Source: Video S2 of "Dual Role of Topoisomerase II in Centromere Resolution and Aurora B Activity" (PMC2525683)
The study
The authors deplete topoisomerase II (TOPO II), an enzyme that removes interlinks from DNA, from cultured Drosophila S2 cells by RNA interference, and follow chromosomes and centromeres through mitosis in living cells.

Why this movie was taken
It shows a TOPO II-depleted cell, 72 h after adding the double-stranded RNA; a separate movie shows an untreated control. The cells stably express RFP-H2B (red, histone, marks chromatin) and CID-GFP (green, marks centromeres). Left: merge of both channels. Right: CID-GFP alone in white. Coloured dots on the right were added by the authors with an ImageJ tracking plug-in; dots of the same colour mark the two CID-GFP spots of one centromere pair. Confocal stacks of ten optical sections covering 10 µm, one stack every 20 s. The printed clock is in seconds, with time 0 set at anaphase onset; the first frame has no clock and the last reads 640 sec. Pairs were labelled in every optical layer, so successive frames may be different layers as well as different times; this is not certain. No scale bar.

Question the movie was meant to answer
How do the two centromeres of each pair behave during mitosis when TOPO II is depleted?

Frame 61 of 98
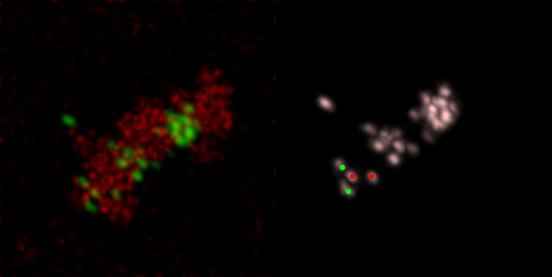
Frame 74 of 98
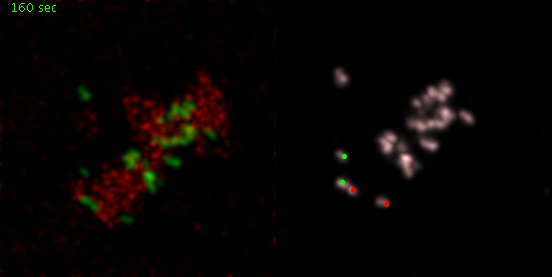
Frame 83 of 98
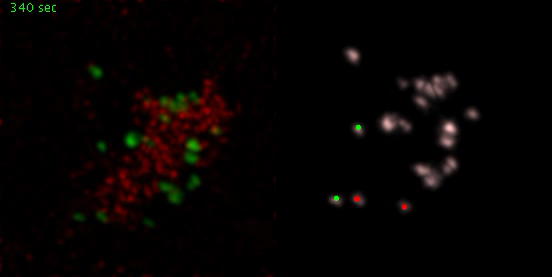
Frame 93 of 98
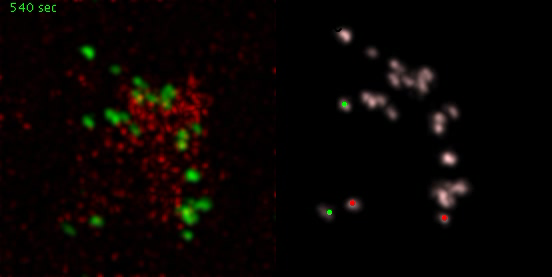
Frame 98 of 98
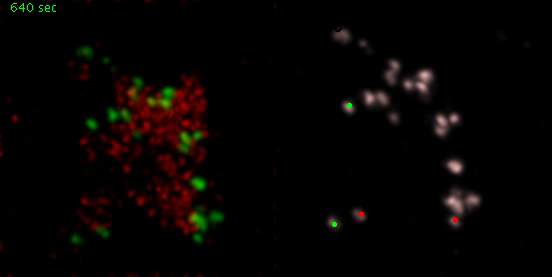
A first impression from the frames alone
A different sister assignment would put the widest-separating two spots on the main spindle axis. In the frames, the two inner spots (one per authors' pair) merge at 140-240 s, after their arrangement changes sharply between 80 and 140 s. At 160 s the line joining the two OUTER spots runs almost parallel to the split of the middle CID cluster, and the merged inner doublet is elongated in roughly that direction too. Inference: if identities were exchanged (here, or in the near-overlap at frames 23-25), the outer spots could be true sisters segregating normally and the inner two an unseparated or late-separating sister pair. The 'half-segregation' and near-perpendicular pair axes would then be tracking results, not chromosome behaviour. Against it: the row of four at frame 1 supports the authors' pairing, so a swap is required, and when the inner spots resolve after 240 s they part mostly across the spindle axis.

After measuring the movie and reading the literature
Tracked centromere pairs cannot be told apart securely
In one movie of one cell lacking topoisomerase II, the two tracked centromere spots that part most do line up with the inferred spindle axis, but the spots overlap so often in the flattened images that who is whose sister cannot be settled, and the overlap the reader pointed to could not by itself have caused the proposed swap.

The decisive test, blind 3D re-tracking of the original stacks, cannot be run here, so sisterhood in this one cell stays untested.

When a chromosome divides, its sister centromeres should go to opposite poles. The paper says that without TOPO II they stay together and go to one pole. In Video S2 four spots at the edge of the plate carry coloured dots, one colour per pair. The first reader noticed that the two spots that part most differ in colour, and asked whether they might be the real sisters.

What is seen holds. In the unpainted left panel the two inner spots close to 0.2 µm between 140 and 240 s, then part. At 160 s the line joining the outer spots lies at 132°, against 134° for the normal to the chromatin band. But two centromeres drawn to opposite poles line up so whether or not they are sisters.

The proposed mechanism fails in part. Exchanging the two inner spots cannot make the outer spots sisters; the link model gives that outcome at most 0.002 from frames 66 to 98. An exchange between an outer spot and an inner spot of the other colour is needed. Such close approaches occur: g1-r1 in 15 frames, g2-r2 in 12, of 81.

Over the whole movie the model does not decide. The outer pairing scores 0.02-0.25 from the dots and 0.31-0.61 from the fits; leaving out unresolved frames moves this to 0.22-0.36 and 0.33-0.92, against my first weighting. In the control the model keeps the authors' pairs in 6 of 6 combinations and recovers 3 of 3 injected swaps, though one falls to 0.774 at a looser setting. The authors' pairs have the steadiest spacing before anaphase, and depth information I lack; spacing may also have guided their tracking. I give their pairing 0.45, the other split pairing 0.25, the reader's 0.25, and 0.05 to a four-centromere diplochromosome, which Fig S1 reports at 96 h.

Fig 2B appears to mark the red pair of this cell as migrating to the same pole, yet those spots end 3.6 µm apart. In S4 same-colour dots stay 7.6-12.9 movie pixels apart wherever both resolve. So this cell is a weak example of the claim; S4 fits it better. That concerns 1 cell, not the paper's conclusion. Work on fly brains found no failure of centromere resolution in Top2 mutants (PMC4207652). What is new is only the insecure pairing in this cell.

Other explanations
A. Authors' pairing correct, each pair half-segregating (0.45). For: under their labels both pairs have the steadiest pre-anaphase spacing (SD 3.8 and 3.5 px vs 5.7-8.1 px for the other four combinations); they labelled every optical section. Against: spacing may have guided their linking (circular); over frames 1-66 the dots without skipping give it only 0.09 at sigma 3.
B. g1r1|g2r2 (0.25). For: dots favour it over frames 1-23 and 1-66, fits over 23-66; an inner swap at 72-78 is nearly a coin toss. Also splits each pair. Against: falls to 0.04-0.33 when unresolved dot frames are left out (threshold 8-9).
C. Outer spots sisters, inner pair unresolved or late-separating (0.25). For: nearest-neighbour linking of the fits ends here; fits with unresolved frames skipped give up to 0.92 at sigma 2.3; the inner pair ends 1.08 µm apart, close to control sister spacing before anaphase (Fig S3C). Against: needs a net outer-inner exchange; dots give 0.02-0.36; a sister-tether term gives 0-0.21, but that model failed 2 of 6 control pairs; g1-r2 spacing under the authors' labels reaches 43.6 px (1.7 µm) before anaphase.
D. The outer line on the axis proves sisterhood: rejected; any two centromeres going to opposite poles line up so.
E. Diplochromosome (0.05, untested): Fig S1D reports four dodeca-satellite signals in 60% (n = 60) of chromosomes at 96 h; the row of four at frame 1 could be one such chromosome, making two-by-two pairing moot. This cell is at 72 h and has no such marker.
F. Splice or scaling artefact: only frame 26 is misaligned.

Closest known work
PMC2525683 (opened; source): same cell and labels; reports co-migration to one pole. Not in the passages read: label ambiguity, or half-segregation of these two pairs.
PMC4207652 (opened, passages only; nearest independent paper): Drosophila Top2 mutant brains; never saw whole lagging chromosomes with unseparated sisters and states centromere resolution is not affected there, unlike S2 cells. Same question, different tissue, fixed cells, no tracking. 
PMC9191203 and PMC5957430 (search abstracts only): 3D kinetochore tracking and pairing; tracking in fly spermatocytes.
Left as new: only that the published pairing of these 4 spots in 1 cell is not secured by the 2D movie, and that the marked red pair ends well apart.

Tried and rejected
First overlay with wrong panel offset discarded after cross-correlation. Gaussian fit of frame 26 failed (panels misaligned); dot positions were used, or the frame left out. First link model used the failed fit and was rerun. Sister-tether term set aside: wrong pairing in 2 of 6 control pairs. CID intensity as identity cue was not used: fitted amplitudes of one spot vary up to several-fold between frames. K-means spindle axis unstable. Detection check: injected outer-inner swap recovered in S2 frames 44-50 (outer 1.0) and control S1 (0.972 at 3 of 3 insertion frames). Adverse: control green-red at sigma 3 gives authors only 0.774, so results at sigma 3-4 are weak; at sigma 4 the fits are near one third each.

